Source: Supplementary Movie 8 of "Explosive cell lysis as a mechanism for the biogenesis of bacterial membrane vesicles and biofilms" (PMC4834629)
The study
The authors grow P. aeruginosa as interstitial biofilms, thin layers of live cells spreading between a coverslip and a slab of nutrient gellan gum, and image them to study where extracellular DNA and membrane vesicles (small membrane-bound spheres outside cells) come from.

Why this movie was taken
Wide-field imaging with a membrane stain had shown fluorescent particles outside the cells, too small to make out their form. This movie looks at such a biofilm with fast 3D structured illumination super-resolution microscopy (resolution limit about 110 nm). The strain is PAK; no mutation or added stress is mentioned. There is a single panel. Green is FM1-43FX, a lipophilic stain that marks membranes, so cells appear as outlines. There is no DNA or protein marker. The printed clock is in minutes and seconds, 00:00 to 00:28, with 29 frames (about 1 s apart if evenly spaced). Scale bar 2 µm.

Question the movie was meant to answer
What does the membrane-stained material outside the cells look like, how is it arranged relative to the cells, and does it change position over time?

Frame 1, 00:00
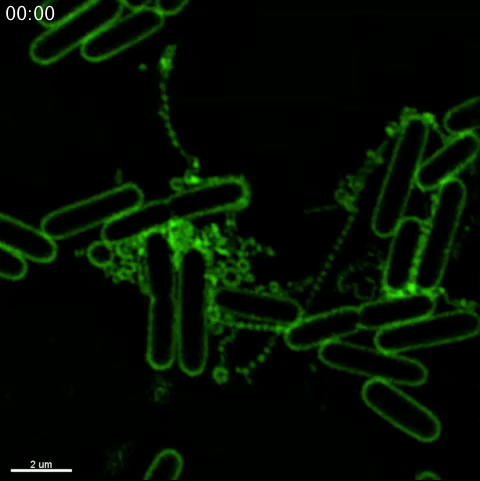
These are Pseudomonas aeruginosa rods spreading as a thin biofilm between glass and gellan, where cells normally grow, divide and crawl using type IV pili while sharing a matrix that includes DNA and membrane vesicles. Each cell has an inner and an outer membrane, too close together to resolve here, so FM1-43FX draws a single outline. The cells in view have continuous envelopes, and several are narrowed or crossed by membrane at midcell, consistent with division.

Much membrane also lies outside the cells. It has closed into vesicles, seen as hollow rings, from specks near the resolution limit to one about 0.8 µm wide, nearly a cell width, beside a cell pole. Vesicles crowd into the gaps where cells meet, with a dense mass at the shared end of the two parallel rods, and others line up as beaded strings several micrometres long, some reaching from one cell group to another.

In other work, such vesicles arise by outer-membrane blebbing or when fragments of lysed cells reseal (PMC6375607); the size range and local heaps could fit lysis, but no frame yet shows their origin. The strings may be vesicles held on an unstained filament, perhaps DNA, or a membrane tube pearling into beads. The next 28 seconds test whether this material drifts freely or stays tethered.

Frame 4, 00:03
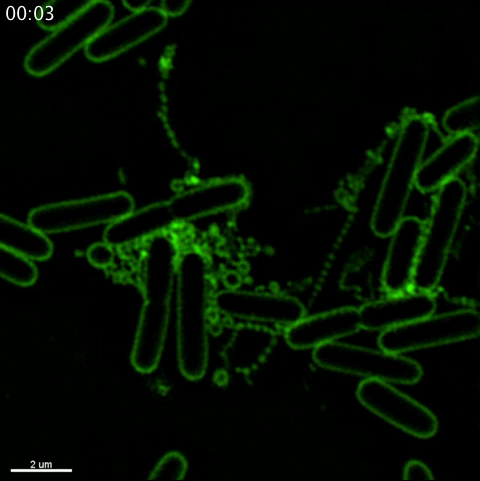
The cells are moving while most of the vesicle material holds its place. One of the two parallel rods pivots about the pole buried in the vesicle mass, and its free pole swings about 0.5 µm from its neighbour. Its two halves turn together, so the daughters are still joined at the constriction. The rod at upper left also turns and slides outward by a similar distance, and neighbours in the far cluster slip past each other.

About 0.15 µm/s is far too fast for growth and fits type IV pilus retraction, though pili are unstained and pushing by neighbours could contribute.

The large vesicle and the long beaded strings stay put, and beads keep their order. Free vesicles this small would diffuse far within 3 seconds, so they are probably tethered to each other, matrix or a surface. The tethers are flexible: the short strings beside the parallel rods bow and the faint curled strands near the right-hand cells change shape. This favours attachment but does not separate DNA from membrane tubes.

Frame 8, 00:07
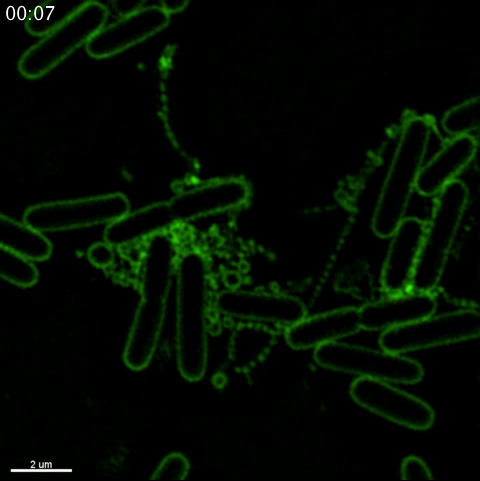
The biofilm now shows two classes of extracellular membrane: a held majority and a loose minority. The long beaded strings and the packed vesicles keep their arrangement even as cells shift around them, strengthening the case for tethering. In contrast, a faint membrane patch just beyond the free poles of the parallel rods passes into the gap between them. At 00:05 it is seen at both places, so it is probably the same material, which travels about 1.3 µm in all, by diffusion or by flow as the gap opens.

The pivoting rod carries on outward, but its free pole covers only about 0.3 µm in four seconds, well under half its earlier rate. Its buried pole stays in place, so the vesicle mass or its neighbours probably act as a hinge.

The short string beside the other parallel rod straightens without losing continuity, as a slack, flexible tether would. The curled strands near the right-hand cells need a caution: structured illumination can distort moving material, so their apparent shape may not be real.

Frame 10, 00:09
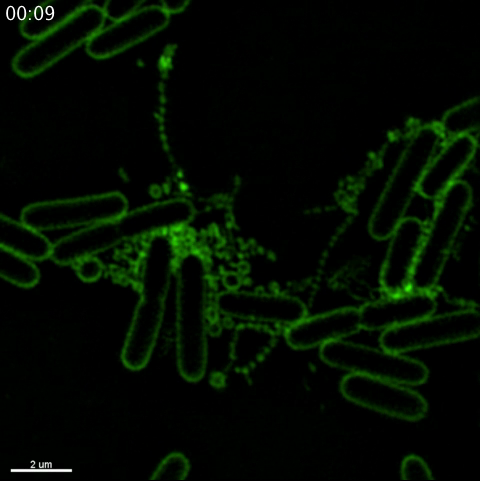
The dividing rod lying across the vesicle mass suddenly slides lengthwise toward the neighbouring pair of cells, covering about 1.6 µm in roughly one second after barely moving in the second before. Its halves travel together and its envelope stays intact. This is about nine times the mean speed measured for single pilus retraction, 0.18 µm/s (PMC11868832), so steady pulling is unlikely. It better fits "slingshot" motion, in which P. aeruginosa can move some twenty times faster than by pulling (PMC4263163), probably after an attachment let go; recoil of stretched matrix could contribute. In the far cluster, the lowest rod and the long uppermost rod also swing by about 0.3 µm in the same second, though nothing visible links them to this cell.

The slide tests what is attached to what. Vesicles that edged the trailing pole largely stay behind as a loose strand, so they were probably held more firmly to the matrix than to the cell. The large vesicle is displaced about 0.6 µm, much less than the rod, and stays round, so it is movable rather than fixed. The beaded string ending on this rod has its near end drawn about 0.4 µm and becomes straighter, while its far end holds and its beads remain connected, behaving as a flexible, anchored tether. The mass itself hardly shifts.

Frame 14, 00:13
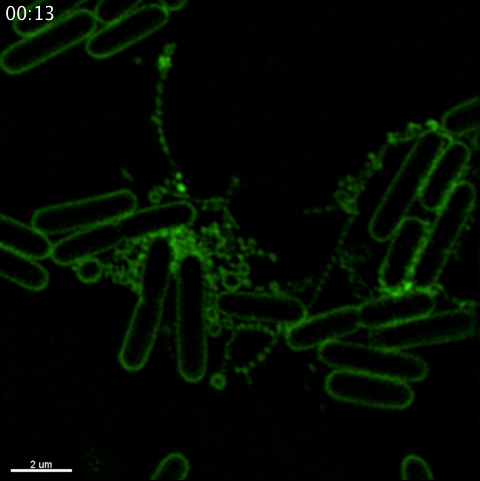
The cells keep moving in short, separate steps while the vesicle network yields without breaking. The dividing rod stays where its slide left it. The rod lying against its outer side stays nearly still, then slips about 0.3 µm in the last second; in the far cluster, the lowest rod makes most of its 0.6 µm shift in the first second, and another rod starts sliding under its dividing neighbour only at the end. Such unsynchronised steps suggest that each cell pulls with its own pili, though pushing by neighbours may add.

The long string near the far cluster bows and straightens repeatedly, with both ends held and beads in order: probably a slightly slack tether moved by thermal motion or flow. Part of the curled material now resolves as a looped, partly beaded strand leading to the vesicle-rich cell junction, so it is probably a floppier thread rather than pure artefact. A faint membrane patch appears in open space about 2 µm from the nearest cell pole, where similar patches came and went at 00:00 to 00:01 and 00:04 to 00:07, consistent with a loose minority drifting through the focal plane.

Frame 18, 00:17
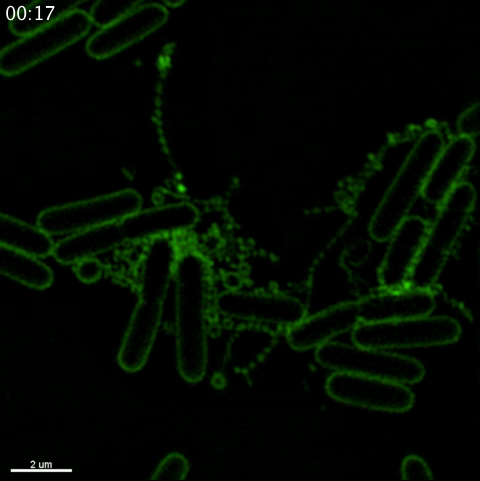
Pili probably keep moving rods independently while the vesicle threads stay held at their ends. In the far cluster, one rod slides about 0.5 µm further under its dividing neighbour, mostly before 00:16, then stops; the image at 00:14 repeats that of 00:13, so its exact pace is uncertain. The beaded strand that reached its outer pole does not follow. It swings into the vacated space still joined to the vesicle-rich junction, so its grip there is probably firmer than any on this cell. At the cluster's outer end, a rod moves about 0.3 µm the other way, away from the group, and leaves the vesicles behind, which argues against one shared flow carrying everything.

The long string near this cluster stays nearly straight until the last second, when its lower half bows by about 0.5 µm with both ends held and its beads still in line. This parts it from the curled strand, which resolves as a hooked thread, supporting a separate, floppier filament. The faint patch in open space fades out within three seconds, again suggesting untethered material leaving the focal plane.

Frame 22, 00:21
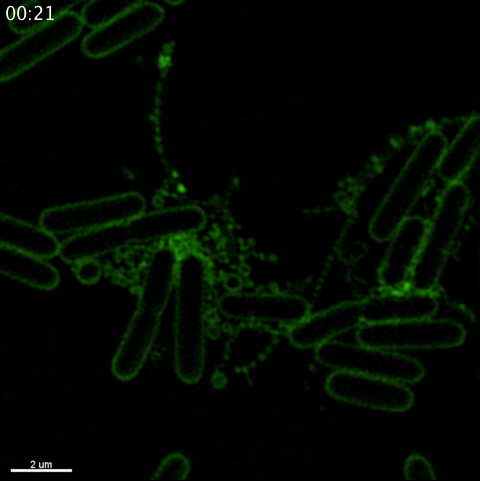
The cells are now probably being moved by pushing as well as by pili. The left-hand pair advances about 0.2 µm, and the dividing rod touching it shifts by the same amount in the same direction, partly reversing its earlier slide. The large vesicle does not follow this time, so its link to that rod is loose.

The pivoting rod slides lengthwise about 0.3 µm, its buried pole drawing back within the vesicle mass while its free pole swings further out. The mass is therefore a yielding hold rather than the fixed hinge suggested earlier. A faint membrane patch in the gap stays put for three seconds, then apparently jumps about 0.8 µm to this rod's flank, as briefly trapped material would when released.

In the far cluster, the uppermost rod travels about 0.9 µm outward, mostly in the last two seconds, while the adjacent vesicle row stays. The long string's bow springs back about 0.4 µm toward straight with its ends held, supporting a flexible tether but not identifying its core.

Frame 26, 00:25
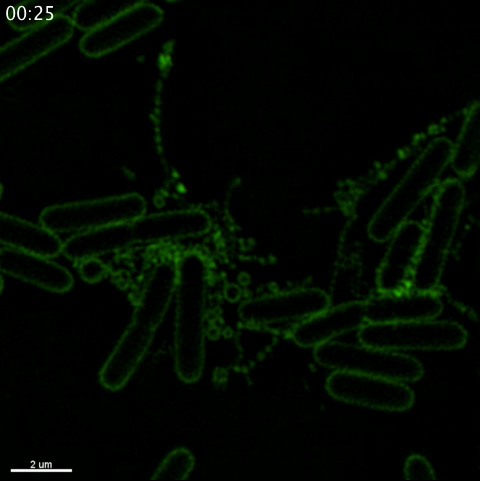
Biofilm cells now move together with the ends of some threads. The short rod between the two groups slides about 0.7 µm toward the far cluster, slowly at first, fastest between 00:22 and 00:23 and then slowing, probably by pilus retraction. The lower end of the long string near the far cluster sits at its leading pole and is carried along by more than half a micrometre, while the string's other end holds. The hanging strand at the trailing pole also follows at that end, swinging across while the ring-shaped vesicle near its other end stays. These threads probably tether cells to the vesicle network, although the leading pole could simply be pushing its string, whose two ends come closer together rather than being pulled taut. The ring-shaped vesicles behind the cell stay. The curled thread swings against the long string and then back, so it too remains loose and flexible.

The pivoting rod's free pole swings out another half micrometre, fastest late in the interval. As its other pole withdraws, the dense mass loosens and spreads toward the vacated space, like a deformable heap of separate vesicles; fading stain or focus may exaggerate this.

In the far cluster, a rod turns away from the vesicle row, which remains as a beaded line, so its beads hold together without that cell's support.

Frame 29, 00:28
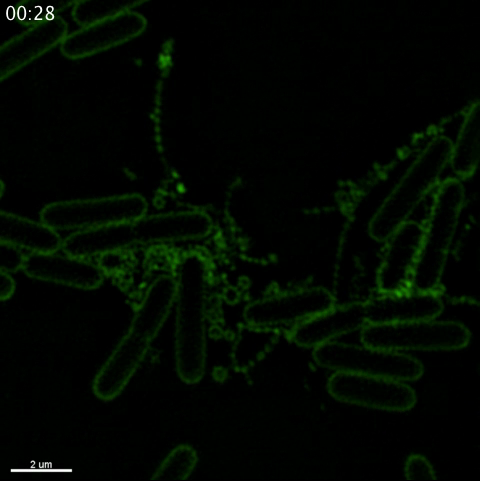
The cells now press on and pull out of the vesicle material, showing it to be soft but cohesive. The lower left-hand rod slides about 1 µm toward the vesicle mass, fastest in the middle second, as its neighbours stay nearly still, so pilus pulling is more likely than a group push. As it arrives, the large vesicle is shoved about 0.7 µm into the mass and ends flattened but closed, as a flexible membrane sac would under pressure; a change of focus may exaggerate this.

The pivoting rod's once-buried pole withdraws nearly half a micrometre with its envelope intact, leaving a cavity under an arch of vesicles. The mass is thus more cohesive than the heap of separate vesicles suggested earlier, probably held together by matrix.

The long string keeps its ends and beads, whereas the faint patch between the parallel rods keeps shifting. No visible cell has lysed or shed a vesicle in 28 seconds, so the vesicles' origin and the threads' core remain open.

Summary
*P. aeruginosa* rods crawl through a soft, cohesive network of membrane vesicles, probably using type IV pili with some pushing by neighbours. FM1-43FX outlines intact envelopes, including those of constricted, dividing rods that move as single units. From 00:00 to 00:07, one of two parallel rods pivots about the pole buried in the vesicle mass. At about 00:09, the dividing rod across the mass slides roughly 1.6 µm in about a second, displacing the large vesicle and the near end of the beaded string attached there but leaving other vesicles behind; rods in the far cluster also swing in that second. From 00:10 to 00:21, rods there step mostly independently, while the long string beside them bows and straightens with its ends held. Between 00:21 and 00:25, a short rod slides with the ends of strands moving at both its poles, including the lower end of that long string. By 00:28, the pivoting rod has withdrawn its buried pole, leaving a cavity under an arch of vesicles, and an arriving rod has pressed the large vesicle into the mass. The network deforms but mostly keeps its arrangement.

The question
The movie answers this clearly for form and arrangement and partly for movement. The extracellular material is mostly round vesicles, resolved as hollow rings, from specks near the resolution limit to about 0.8 µm across (00:00). They crowd into gaps and junctions between cells, edge some rods, and form beaded strings several micrometres long, some linking cell groups. Most hold their relative positions, moving when cells drag or press them (00:07 to 00:13, 00:21 to 00:28), while faint patches shift, vanish and reappear, suggesting a loose minority. Tethering is inferred from this behaviour. With one membrane stain, and no lysis or shedding seen, the threads' core and the vesicles' origin remain unknown.

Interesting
First, some beaded threads seem to join cells to the vesicle network, since strands follow the short rod's poles while the material at their far ends holds (00:21 to 00:28). They could help keep cells together. I am moderately sure, because one pole may simply push its strand, which does not become taut. A DNA stain, and DNase added during imaging, would test for a DNA core.

Second, the dividing rod's jump at about 00:09, after near stillness, is about nine times faster than mean pilus retraction (0.18 µm/s, PMC11868832). It could be slingshot motion following release of an attachment (PMC4263163). I am sure of the jump, less so of its cause. Labelled pili and *pilA* or *pilT* mutants would separate pilus pulling from matrix recoil.

Third, the largest vesicle, nearly as wide as a cell, is displaced, left behind and then flattened without visibly opening. It may be a resealed envelope fragment: in another movie of the same study, fragments of a bursting cell curl into ring-shaped vesicles within about five seconds. I am fairly sure it is soft and closed, though focus affects its shape, and unsure of its origin, since blebbing is reported to make most vesicles in other *P. aeruginosa* biofilms (PMC6375607). Inner- and outer-membrane markers, a cytoplasmic reporter and earlier time-lapse would test this.

